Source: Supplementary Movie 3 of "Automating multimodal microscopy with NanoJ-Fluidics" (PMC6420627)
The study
The authors build a computer-controlled Lego syringe-pump array that exchanges liquids on the microscope stage, so that cells can be treated, fixed, stained and imaged without being moved.

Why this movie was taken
It shows live and fixed imaging of the same cells. COS7 cells transiently express UtrCH-GFP, a utrophin domain fused to GFP that labels actin. They were imaged live at 37 °C by HILO (inclined laser-sheet illumination), with 100 raw frames of 33 ms every 10 min; the paper's figure covers 150 min and the movie is described as extended. SRRF is a super-resolution reconstruction computed from the live images. The cells were then fixed and stained with phalloidin-AF647 (actin) for STORM, labelled dSTORM. Early frames show one HILO panel with a clock in minutes; the last is split into dSTORM (top), HILO (bottom left) and SRRF (bottom right). Colours appear to show intensity, not different markers. Scale bar 10 µm. Many frames are repeats, so playback time is not real time.

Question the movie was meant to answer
What does actin do in the live cell over time, and how does actin in the same cell appear with each imaging method?

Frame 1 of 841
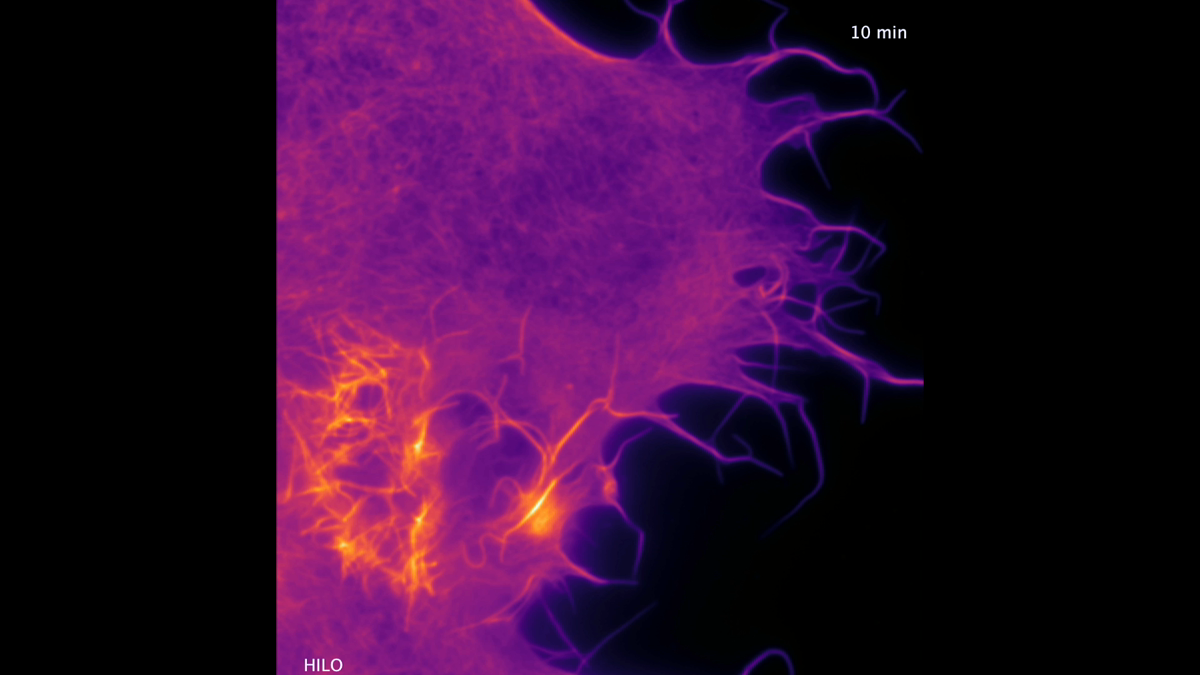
This COS7 cell, a fibroblast-like kidney line, is held in shape by actin filaments that continually assemble, disassemble and are pulled by myosin II. UtrCH-GFP binds the sides of filaments, so its signal reports where F-actin is dense, though free probe and cell thickness add some haze. In such cells, Arp2/3 branching builds meshworks that push the membrane, crosslinkers gather filaments into bundles, and adhesions anchor them to the glass. The experiment follows this turnover every 10 minutes, then fixes the same cell so that its phalloidin-stained actin can be compared with its last live state.

At 10 min the cell is spread and appears to be under tension. A fine, felt-like meshwork, probably cortex, fills the broad sheet, with small F-actin-poor gaps between its strands. The margin curves inward between anchored points and is lined by actin bundles, as expected where contractility pulls against adhesions. Thin, branched and kinked processes extend beyond it; they may be retraction fibres left by a withdrawing edge or filopodia, and one frame cannot separate these. Further inside, F-actin is concentrated in a tangle of short, thick bundles and a bright focus near the edge, possibly dorsal folds or microvilli, or contractile bundles. No broad lamellipodium is evident along this edge.

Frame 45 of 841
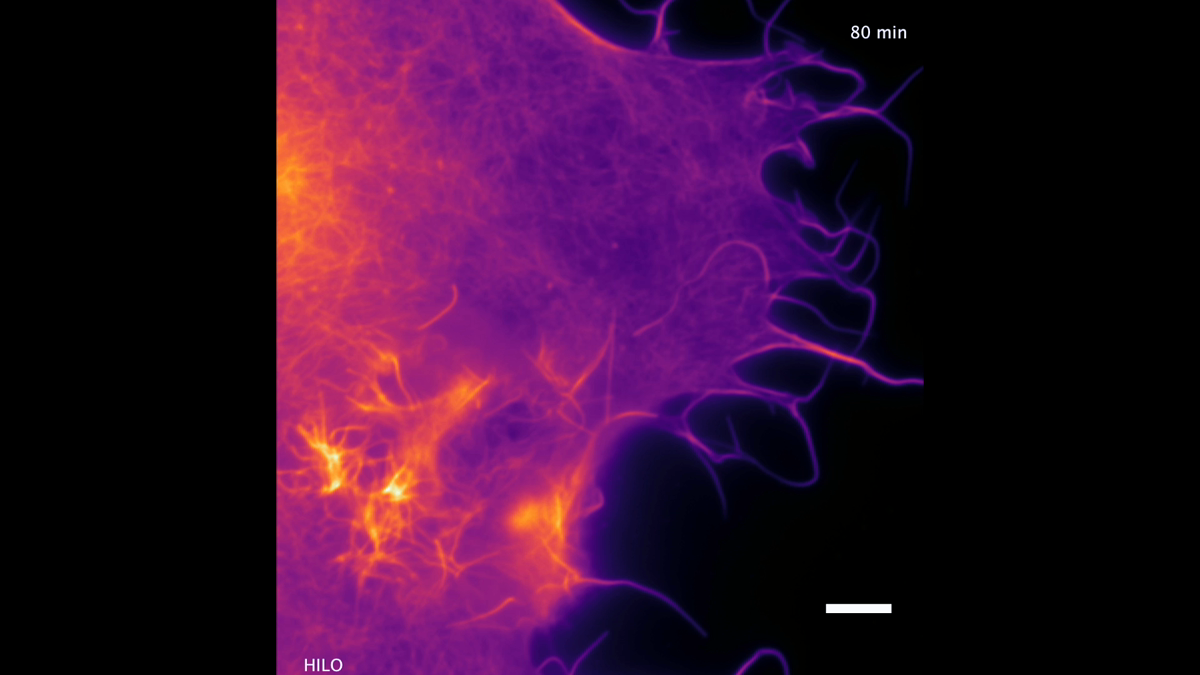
The cell stays spread and anchored while it rebuilds its inner actin and shifts its edges. The tangle of bundles changes arrangement at every 10-minute time point, but from 50 min one star-like focus on its inner flank stays within about 2 µm, and by 80 min a second lies beside it. Myosin II drawing filaments together could do this, as could Arp2/3-driven assembly, which builds actin stars in HeLa cells [PMC5316839]; without markers the movie cannot separate them. Such rapid change argues against stable stress fibres.

The bright bundle near the edge persists to about 50 min, then loosens into a broader patch. The looped process closing off the small bay beside it parts by 20 min and then withdraws, so this bay opens into the wider gap. Below it, another process lengthens by about 8 µm, probably by tip polymerisation, and the sheet begins to fill the next inlet. The smooth distal margin, away from the tangle, creeps outward by about 3 µm. Near the opposite margin, a gap closes and a long curved bundle remains within the sheet, perhaps a former edge bundle.

From 50 to 80 min, UtrCH signal rises sharply in the inner sheet, suggesting denser cortical actin or a thickening cell, which would also add haze.

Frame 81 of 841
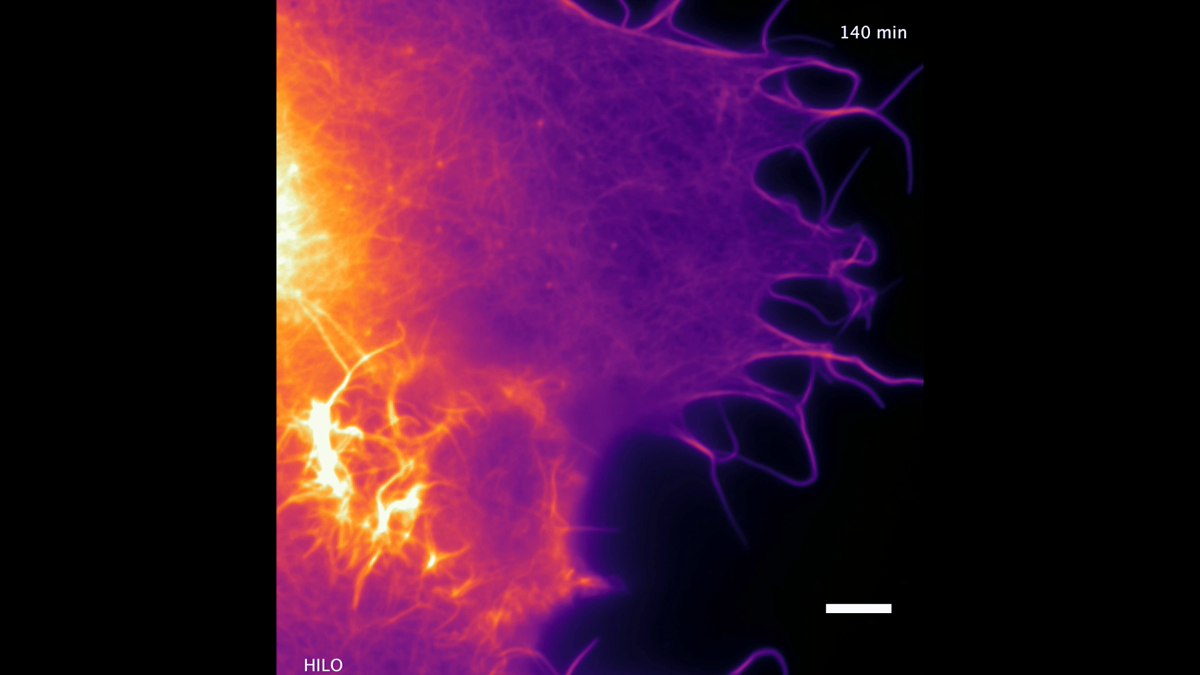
The cell is consolidating its inner actin tangle into a thick, connected scaffold. The two main star-like foci stay near their 80-min positions while bundles join them into an open, cage-like network by about 110 min. One side then thickens into a dense bar by 130–140 min, and at 140 min two straight bundles fork from it into the inner sheet, as if under tension. This weakens the earlier picture of wholesale rearrangement: fine bundles still remodel, but the foci persist. Myosin II and crosslinkers may gather bundles here, but the scaffold brightens overall, so new assembly or thickening probably adds to it.

Elsewhere, bundles are lost. The long curved bundle fades by about 100 min, and the patch beside the bay disperses as the process there shortens by about 12 µm, mostly after 110 min, to a stub. Below it, the sheet advances about 4 µm into the inlet by 120 min with dense actin behind its edge, then draws back about 3 µm, while the distal margin keeps creeping outward. Many outer loops hold; others collapse into kinked knots.

Inner-sheet UtrCH signal climbs overall, but pauses at 90 min and dips at 120 min, and the outer sheet tends to change the opposite way. This argues against a simple cell-wide rise in probe, but leaves local F-actin enrichment, thickening, or a shift in focus or illumination.

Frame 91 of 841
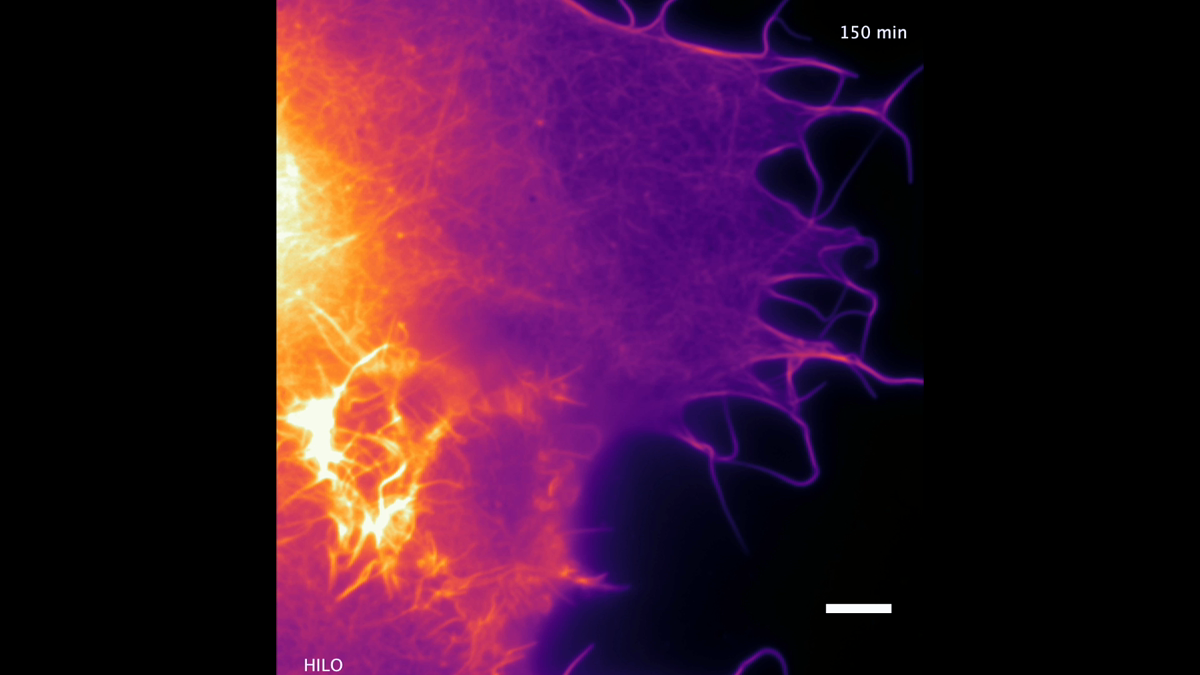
The cell's outer processes prove more dynamic than passive retraction fibres should be. Over this 10-minute step, one free process lengthens across the gap until its tip meets or overlies a neighbour, and a faint straight bundle now runs into the sheet from its base. This favours filopodium-like growth by tip polymerisation, though sliding or reattachment of an existing fibre is possible. Just beside it, the kinked knot has opened into straighter strands and a hook, so the collapse I described earlier was reversible slack rather than loss. Another loop loses its curved outer side, leaving a straight strut and a free spike, as if a tip had let go and recoiled; several neighbours hold, presumably still adhered.

Inside, the scaffold keeps its two main foci but redistributes actin between them: the dense bar gathers into a compact, star-like mass, and the second focus sends tapered bundles outward. The fork toward the inner sheet persists, and one arm becomes more distinct, so this link is holding. Inner-sheet UtrCH rises only slightly, but its brightest part is at the display ceiling, so a levelling-off cannot be claimed.

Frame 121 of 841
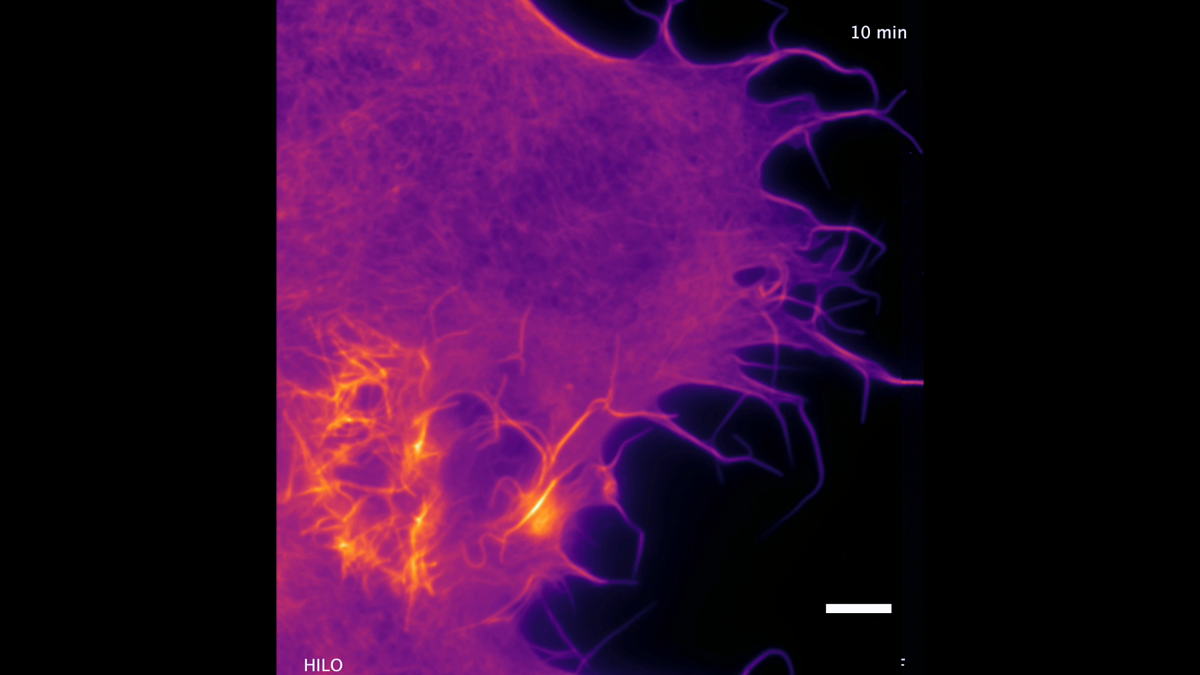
The cell has not undone its remodelling: the clock has returned to 10 min, so this is a replay of the starting state, and the apparent loss of F-actin from the inner sheet is no disassembly event.

The jump does set start against end. At 10 min UtrCH signal is fairly even across the sheet; by 150 min it is steeply higher inside and somewhat lower toward the adhered margin. A thick outer strand is about equally bright at both times, so bleaching alone is an unlikely cause. F-actin may have been redistributed inward, or the cell may have thickened inside while its outer sheet thinned. The broad, smooth gradient makes thickness and haze a serious contributor, although more distinct bundles within it suggest some true F-actin enrichment.

The edges also moved. The smooth distal margin lies about 5 µm further out by 150 min, while the bay beside the tangle has lost its closing process and merged with the wider gap. The loose inner tangle became a denser, star-like scaffold, while the bright bundle near the edge and its branching bundles were dismantled. One thick outer strand kept its course throughout, implying lasting anchorage beside a margin whose finer loops were repeatedly rebuilt.

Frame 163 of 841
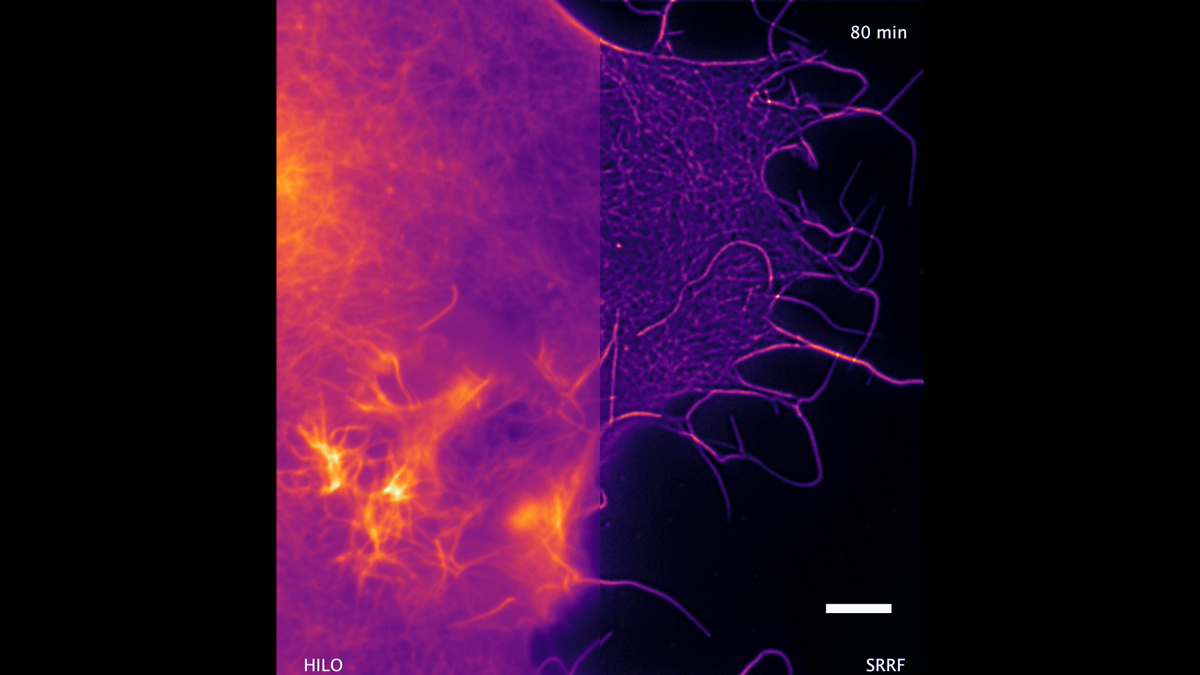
The cell repeats its 10–80 min remodelling, now with SRRF progressively replacing HILO from the outer margin inward; the abrupt darkening there is processing, not actin loss. SRRF strengthens the cortex reading: short, crisscrossing strands with small gaps fill the outer sheet, with few long, straight bundles. Some of that mesh could be reconstruction texture, so its spacing should not be taken literally. The curved bundle stands out as one continuous strand arching inward from where the margin's gap closed, which supports a retained edge bundle.

In the inner tangle, upper bundles loosen, condense into a compact cluster by 50 min and are largely gone by 70 min, while foci lower down gain prominence. So clusters can be transient, probably gathered by contractility or crosslinking and then dismantled, and only some mature into the lasting scaffold. The inner-sheet UtrCH rise is already clear at 70 min and stronger at 80 min.

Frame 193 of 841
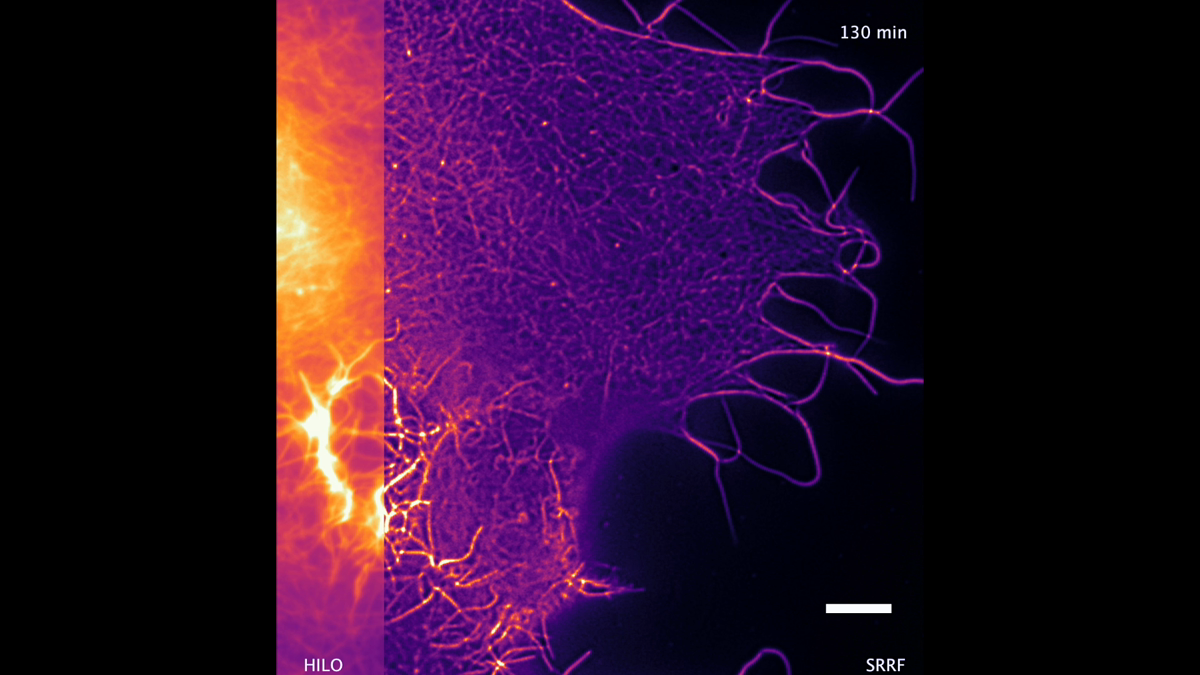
The cell builds up its inner scaffold while dismantling the bundles around the bay. By 130 min SRRF resolves the scaffold's exposed side as short F-actin bundles meeting at bright nodes around meshwork-filled openings. This fits a crosslinked, perhaps myosin-tensioned network, although some nodes may simply be crossings. The dense bar keeps thickening, most strongly after 110 min.

The bundle lining the bay fades gradually, leaving a smooth, diffuse border by 130 min, and the straight bundles entering the sheet there also weaken or vanish. Local tension may have relaxed, or the edge may have lifted out of focus. My earlier "dispersed" patch was too simple: SRRF shows a fine bundle tangle at 100 min, part of which survives as a chain along the margin, while the shortened process keeps a spiky base.

SRRF suppresses haze yet still shows more distinct strands in the inner sheet than the outer, which strengthens the case for some true enrichment there, though its brightness is not a linear measure of F-actin.

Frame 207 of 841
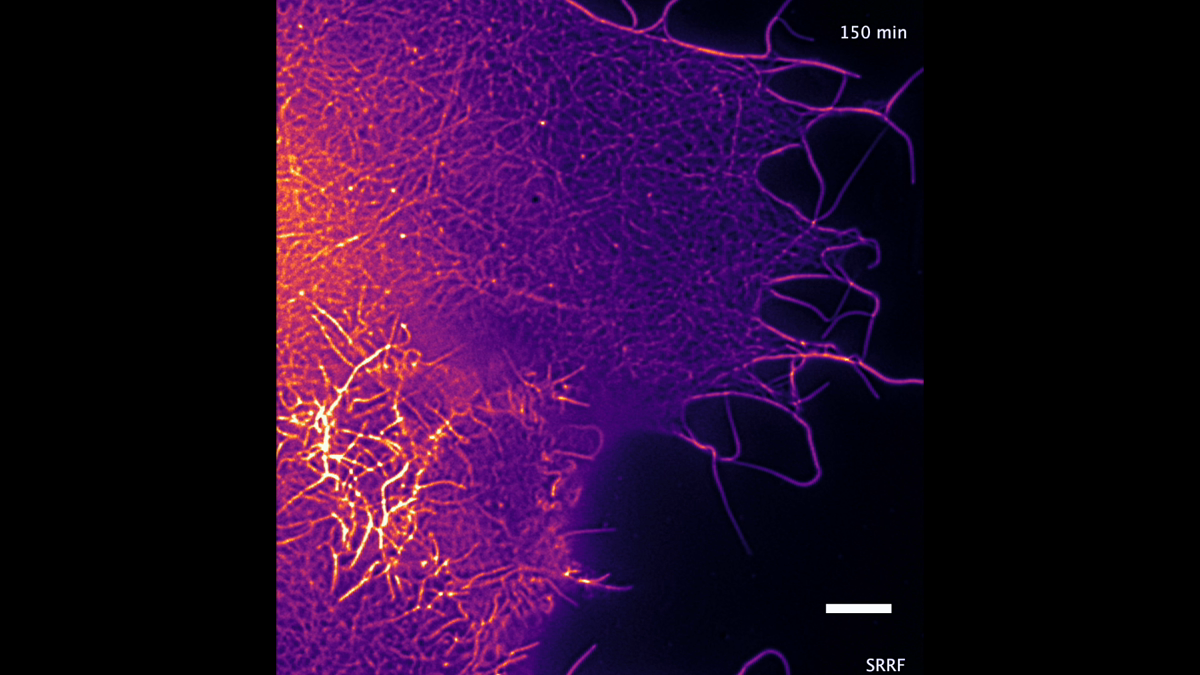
The cell's actin scaffold turns out to be a tree of discrete bundles. With SRRF now covering the whole cell, what HILO showed as a solid bar and star-like mass resolves into a kinked trunk, side branches and shorter strands meeting at nodes, so "compact" overstated its density. Between 140 and 150 min the trunk persists while finer branches rearrange. Both straight arms of the fork join the trunk at 140 min; at 150 min one still curves in to reach it and the other ends just short, so the link to the inner sheet is altered but not severed.

Along the bay, the marginal chain straightens, then breaks into curled pieces by 150 min. This is consistent with severing or lost tension. A thin process protrudes beside it by 140 min and persists, probably a filopodium.

The inner sheet gains longer, straighter bundles within its meshwork, further evidence for real actin reorganisation there rather than haze alone.

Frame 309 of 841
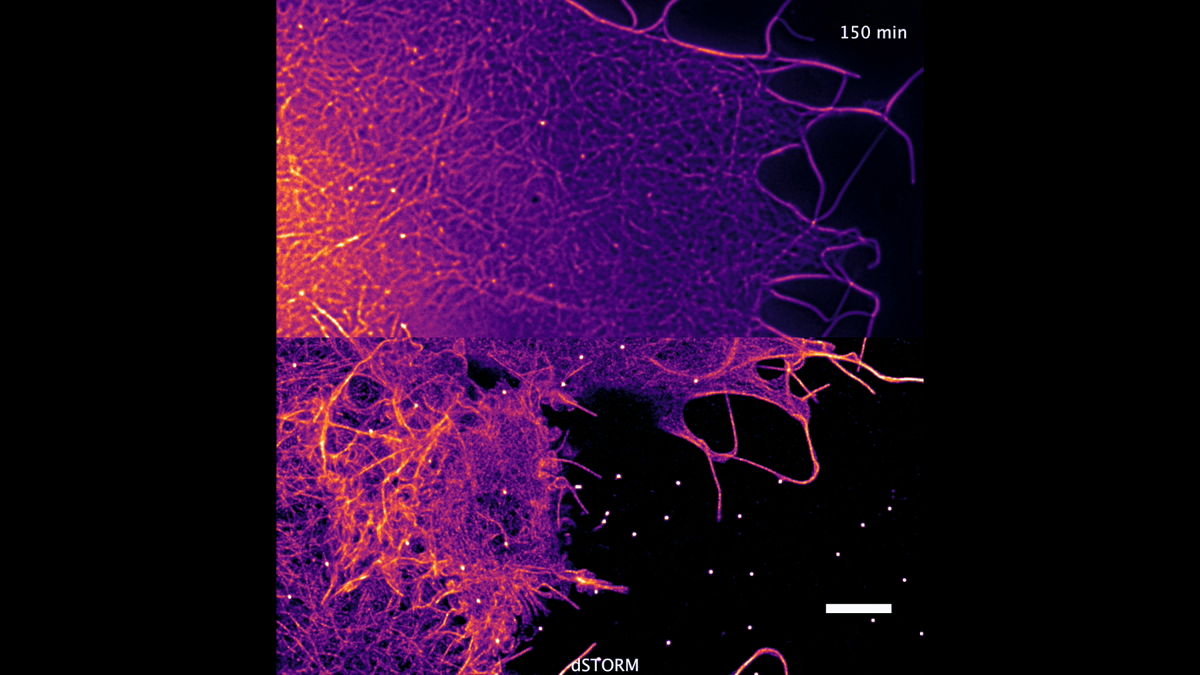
The cell is now fixed, and the 150 min label belongs to its last live state. Phalloidin dSTORM has replaced SRRF over the lower half, so differences there mix probe, resolution and any movement before fixation. The large outer loop and its inner strand keep their courses, implying firm anchorage and little gross distortion. The free process hanging from the loop is shorter and has swung, and the thin process beside the bay is replaced by several fine spikes, suggesting these filopodium-like structures kept moving until fixation, or were disturbed by it.

The scaffold's main trunk survives as a smoother arc among splayed finer bundles, while side branches differ. The cortex below resolves into longer, crossing fibres, so SRRF's short mesh was partly reconstruction texture.

The bay's smooth, diffuse border was largely haze: phalloidin shows a sharp, spiky edge, with an F-actin-poor gap further in, although late retraction could also contribute. Scattered round dots, also on bare glass, are probably fiducials.

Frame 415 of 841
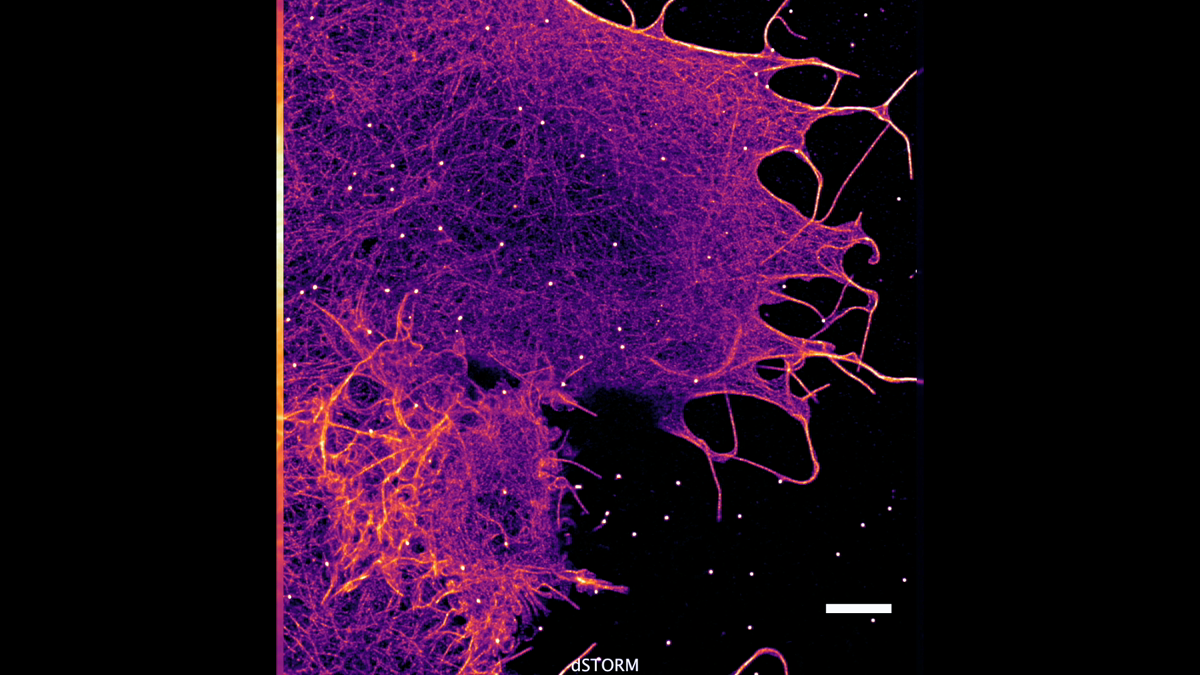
The cell is fixed, so nothing moves here: phalloidin dSTORM now covers the remaining sheet and revises where its F-actin lies. The steep inward gradient seen with UtrCH disappears. Long, crossing filaments form a fairly loose inner cortex, while denser mesh follows the adhered margin, where curved edge bundles probably carry tension between anchors. I therefore overstated inner F-actin enrichment: thickness, free probe and uneven illumination probably produced much of the live gradient, although dSTORM may miss actin outside its focal plane and UtrCH does not label all actin networks equally.

Some live organisation holds up. An oblique inner bundle persists as a fan of finer filaments, and the straight process spanning the outer gap still continues into the sheet. A tapered bundle runs from the inner sheet to the scaffold along the fork's course, so that link probably lasted into fixation. Most outer loops keep their courses, consistent with firm anchorage. Several bright SRRF dots coincide with dSTORM dots, so those are probably fiducials rather than actin foci.

